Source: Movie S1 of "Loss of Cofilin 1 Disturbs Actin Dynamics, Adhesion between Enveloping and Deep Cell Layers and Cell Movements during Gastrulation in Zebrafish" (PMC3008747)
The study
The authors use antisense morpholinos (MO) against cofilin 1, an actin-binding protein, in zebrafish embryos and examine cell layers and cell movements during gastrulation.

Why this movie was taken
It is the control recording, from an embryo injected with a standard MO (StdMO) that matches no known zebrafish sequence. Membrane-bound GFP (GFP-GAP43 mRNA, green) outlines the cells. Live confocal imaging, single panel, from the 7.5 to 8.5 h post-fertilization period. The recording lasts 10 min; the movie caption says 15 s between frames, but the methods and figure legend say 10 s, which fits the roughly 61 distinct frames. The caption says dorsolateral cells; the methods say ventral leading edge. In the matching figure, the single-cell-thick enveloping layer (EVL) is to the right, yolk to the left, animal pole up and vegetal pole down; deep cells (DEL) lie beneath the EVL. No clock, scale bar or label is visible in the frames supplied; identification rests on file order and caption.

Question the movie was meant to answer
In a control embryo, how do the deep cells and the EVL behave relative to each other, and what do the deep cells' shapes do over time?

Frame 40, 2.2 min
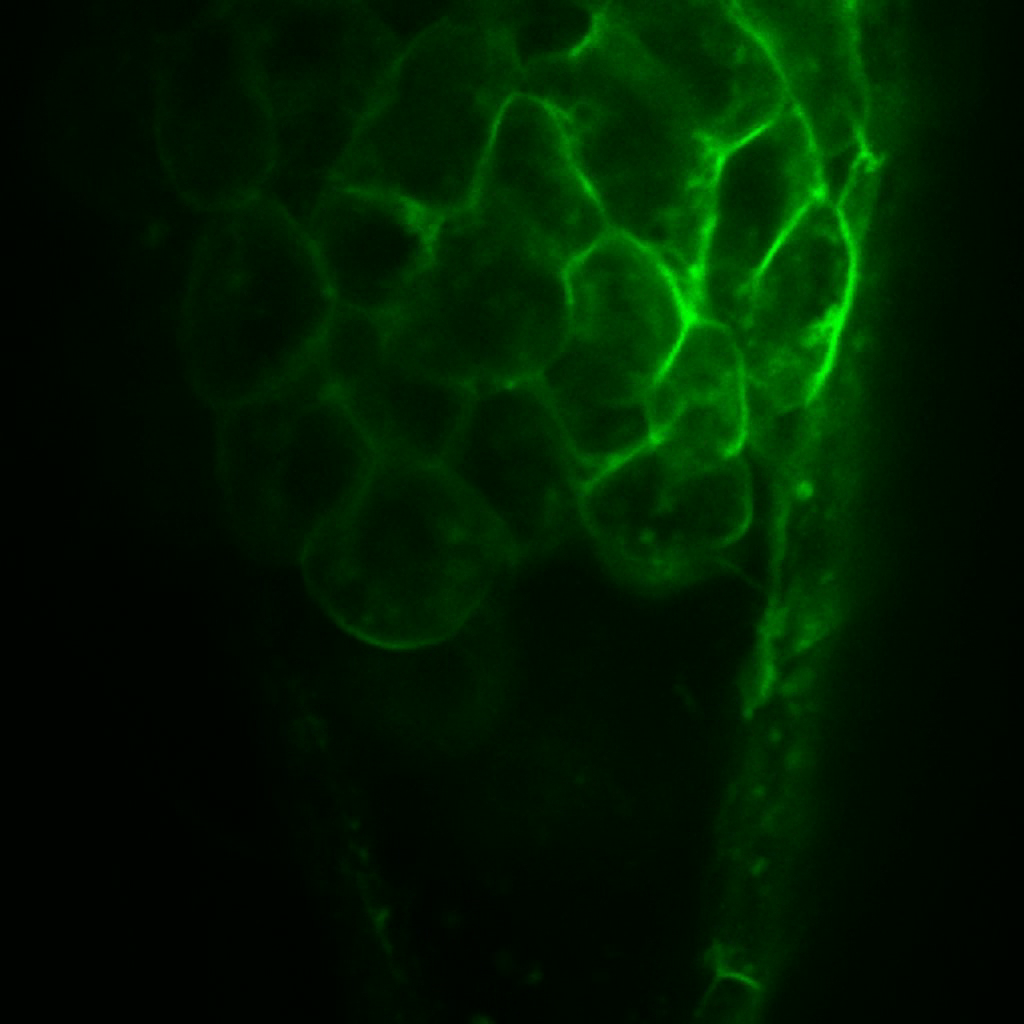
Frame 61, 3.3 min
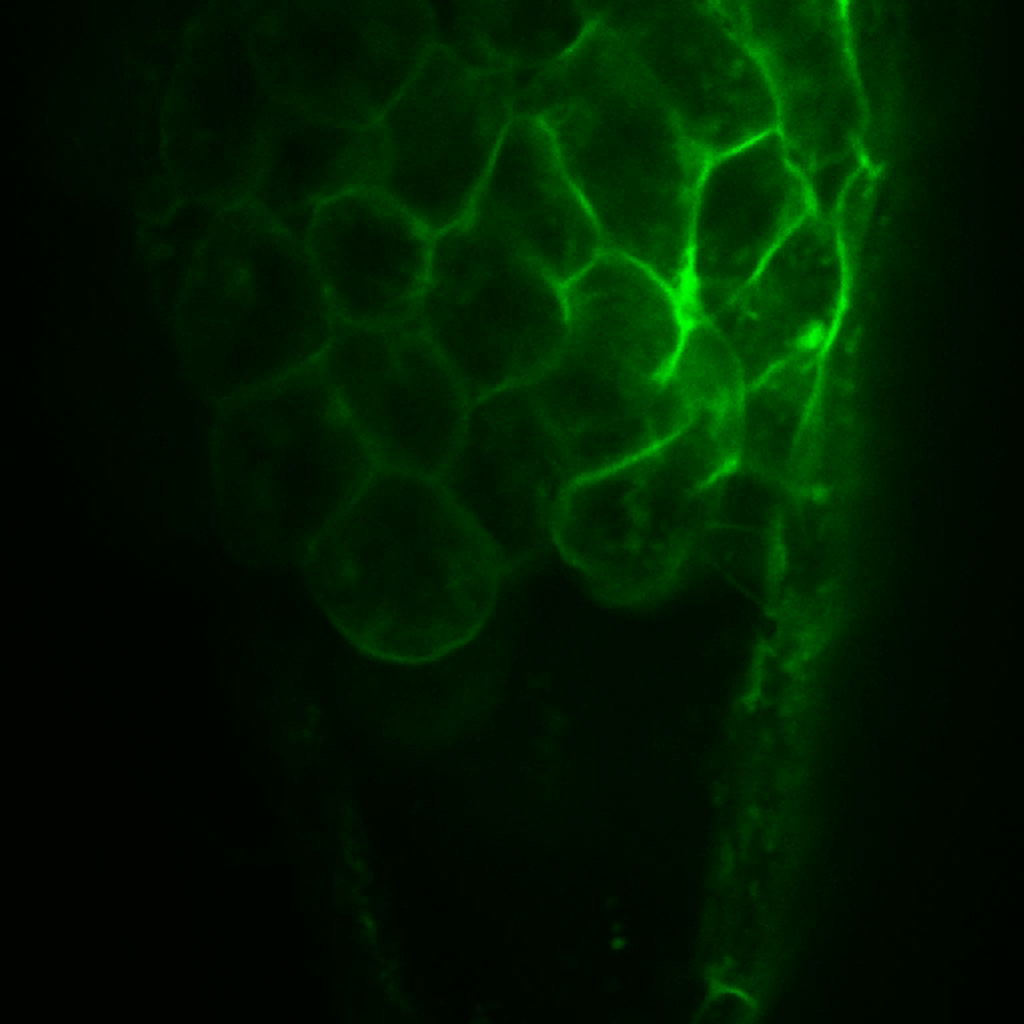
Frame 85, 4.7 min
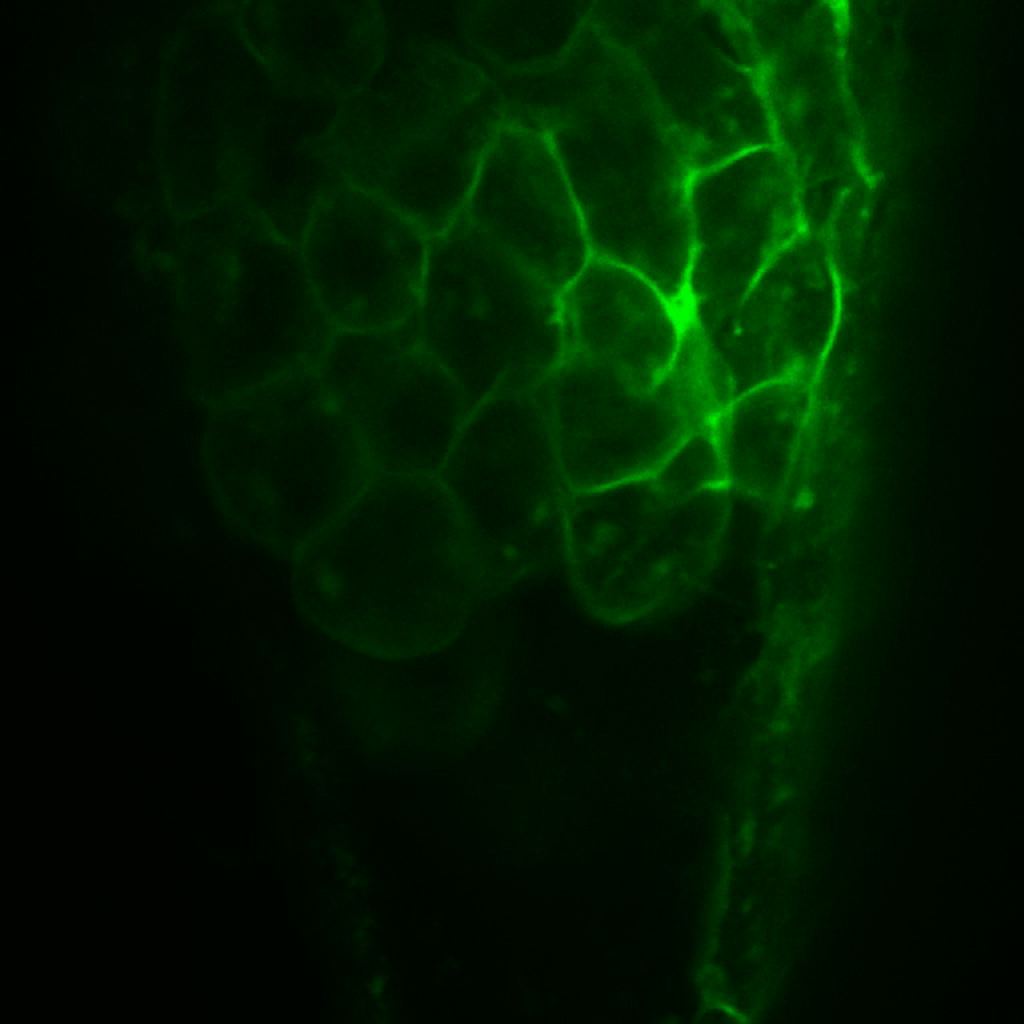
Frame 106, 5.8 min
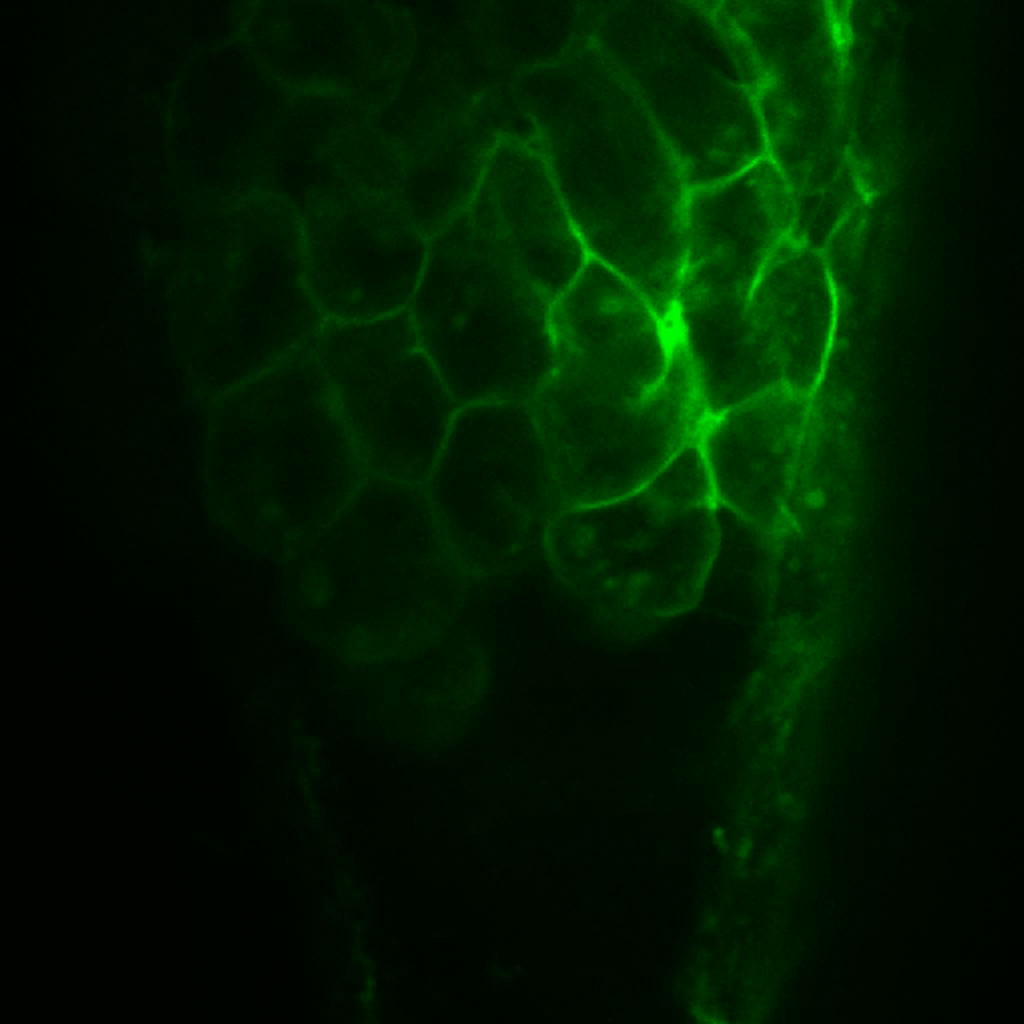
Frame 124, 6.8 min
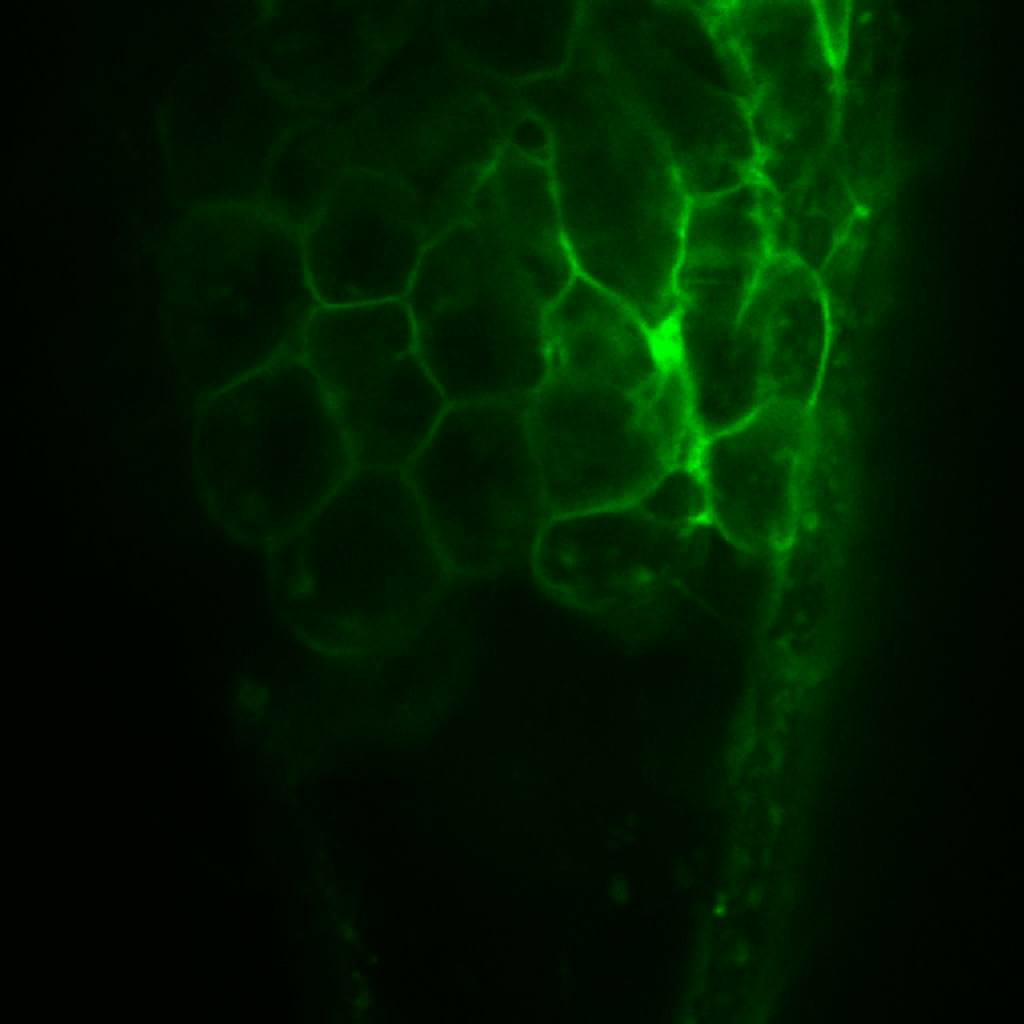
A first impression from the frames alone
One vertex gathers membrane into the brightest node in the tissue as the small cell leaves the plane, then becomes a new straight border. Frames: at 0 min this is an ordinary three-border corner. After the small loops beside it disappear (about 1.4-2.2 min), it thickens into a bright knot. By 4.3-6.8 min the knot is compact and very bright, with a diffuse fan of membrane between it and the next vertex vegetally. The fan narrows, and by 7.1-8.3 min one bright line joins the two vertices. From about 8.6 min the knot spreads and frays. The notes describe the fan and the line but not the knot as a structure with its own history. Inference: as the small cell's section closes, its shrinking contacts may be drawn into folded membrane at the vertex, which later supplies the new border between the neighbours. This would resemble a cell-loss (T2) transition or rosette in a loosely bound mesenchyme-like tissue. A stack of membranes seen edge-on, or the apex of a cell in section, could also look bright.

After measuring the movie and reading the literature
A bright membrane knot forms between moving cells
In one control zebrafish embryo, a corner where several deep cells meet brightens into a compact membrane knot for about six minutes while a small cell leaves the view, but most of the border that appears later forms without the knot losing signal.

One plane and one event decide little about cause: whether the membrane is stacked, folded or simply coming into focus cannot be tested here. What can be tested is whether the knot exists and whether it pays for the border that follows.

Deep cells of the zebrafish gastrula are loosely packed and move in depth, so cells come and go in a single section. In this control movie a small deep cell next to the enveloping layer fades in the first four minutes, and the corner above it becomes the brightest spot in the tissue.

The knot is real (1 event, 1 embryo). It is not saturated, and the 61 distinct images show no break. Its signal rises 58% by 7 min and is back near its start at 10 min. Among 18 other bright spots that could be followed for 3 min, 5 gained 30-45%, but none became as bright. The first reader's description is right.

Its explanation is not supported. The knot fills a small wedge on the animal side of the corner, whose dark lumen disappears between about 2.5 and 3.3 min. The new line gains 73% of its signal between 4 and 7 min while the knot loses none. Some results point the other way: the small cell's outer and top borders do fade early, its footprint dips 15% before recovering, and after 7 min the knot falls 33% while the line still gains some 15%. Late, partial supply is therefore possible, though within either period the two do not trade off.

The simplest reading, at about 60%, is an upright meeting line of three or four cells, stacked as a wedge closes, with the fan as a slanted contact that sharpens into the line. Against it, the strip holding the fan gains 54% in total signal between 4.0 and 5.5 min, which pure tilting would not give; membrane must also enter the plane or the strip. Real gathering of folded membrane (18%) remains open. Slow drift in depth may contribute: several fixed areas change with the knot, by only 2-3%.

The one comparable movie, the cofilin morphant, shows no interior knot, but has few packed cells and a bright patch at a deep cell-EVL contact.

The source paper shows the knot in Figure 7 at 03:20 and 06:40 without comment. Deep-cell exchange in depth is documented, as are gap collapse to three-cell junctions and buckling gap surfaces in frogs. This is one more example of known behaviour, with its mechanism untested.

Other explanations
1. The small cell's closing contacts are drawn into the knot, which then supplies the new border (first reader; T2-like). For: the knot's rise overlaps the loss of the cell's top and EVL-side borders; footprint signal dips 15% (915 to 781, f10-f37) at the start of the knot's rise; after f127 the knot falls 33% while the line gains a further 15% to f154. Against: the knot fills a wedge beside the cell; the footprint dip is regained by f73 (879); knot and line show no trade-off at f73-f127 (r = -0.11) or f127-f181 (r = 0.04), and only the pooled f73-f181 value is negative (r = -0.60). The footprint sum includes the fan, so it is not border length. About 12%.
2. Real gathering or buckling of membrane in a closing wedge, without supply of the line. For: lumen then solid fill, later fraying. Against: no depth data. About 18%.
3. Field-wide plane shift as sole cause. For: three of six fixed areas anti-correlate with the knot (r = -0.77 to -0.87). Against: they vary 2-3% against 14% for the knot; no frame-to-frame break is seen. About 7%; slow drift may contribute to the best reading.
4. Adhesion- or actin-rich node: untestable with this membrane marker; about 3%.

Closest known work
Nearest opened: PMC3744077 (passages). Zebrafish deep cells intercalate up, down and laterally (31% of first events downward in wild type), and first-level cells often move back deeper. Same: deep cells leave a level during epiboly. Differs: nuclei with estimated boundaries, sphere to 50% epiboly. Left as new: the visible membrane history of one vertex.
PMC12448319 (passages): Xenopus gastrula gap surfaces buckle and crumple as gaps change. Same: closing gap with changing contour. Differs: frog, explants; no compact knot in the passages read.
PMC8055543 (passages): collapse of interstitial space to tricellular junctions in a four-cell model for zebrafish blastoderm. Differs: connectivity and rigidity, not membrane signal.
PMC11500814, PMC10247533, PMC4775222 (search listings only): multi-cell vertices and rosettes in epithelia and mouse axial mesoderm. Not opened.

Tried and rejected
Saturation, bleaching, splicing or repeats as cause. Whole-field focus change as sole cause. Path tracing of the EVL-side border into the new line: inconclusive, contrast near or below zero between f64 and f91 at three of five rows, and at the 40 px row the path jumped to another border. Single-row line contrast: dropped as the main test because rows disagree (at 55 px 61 of a final 71 by f127, but at 70 px 63 of a final 100 and at 85 px 49 of a maximum 103); replaced by the strip between two nodes. The automatic knot tracker slid upward by about 25 px at f43-f61, so hand-placed anchors were used; these and the lower node's position are by-eye choices. S7 and S9 lack membrane label.

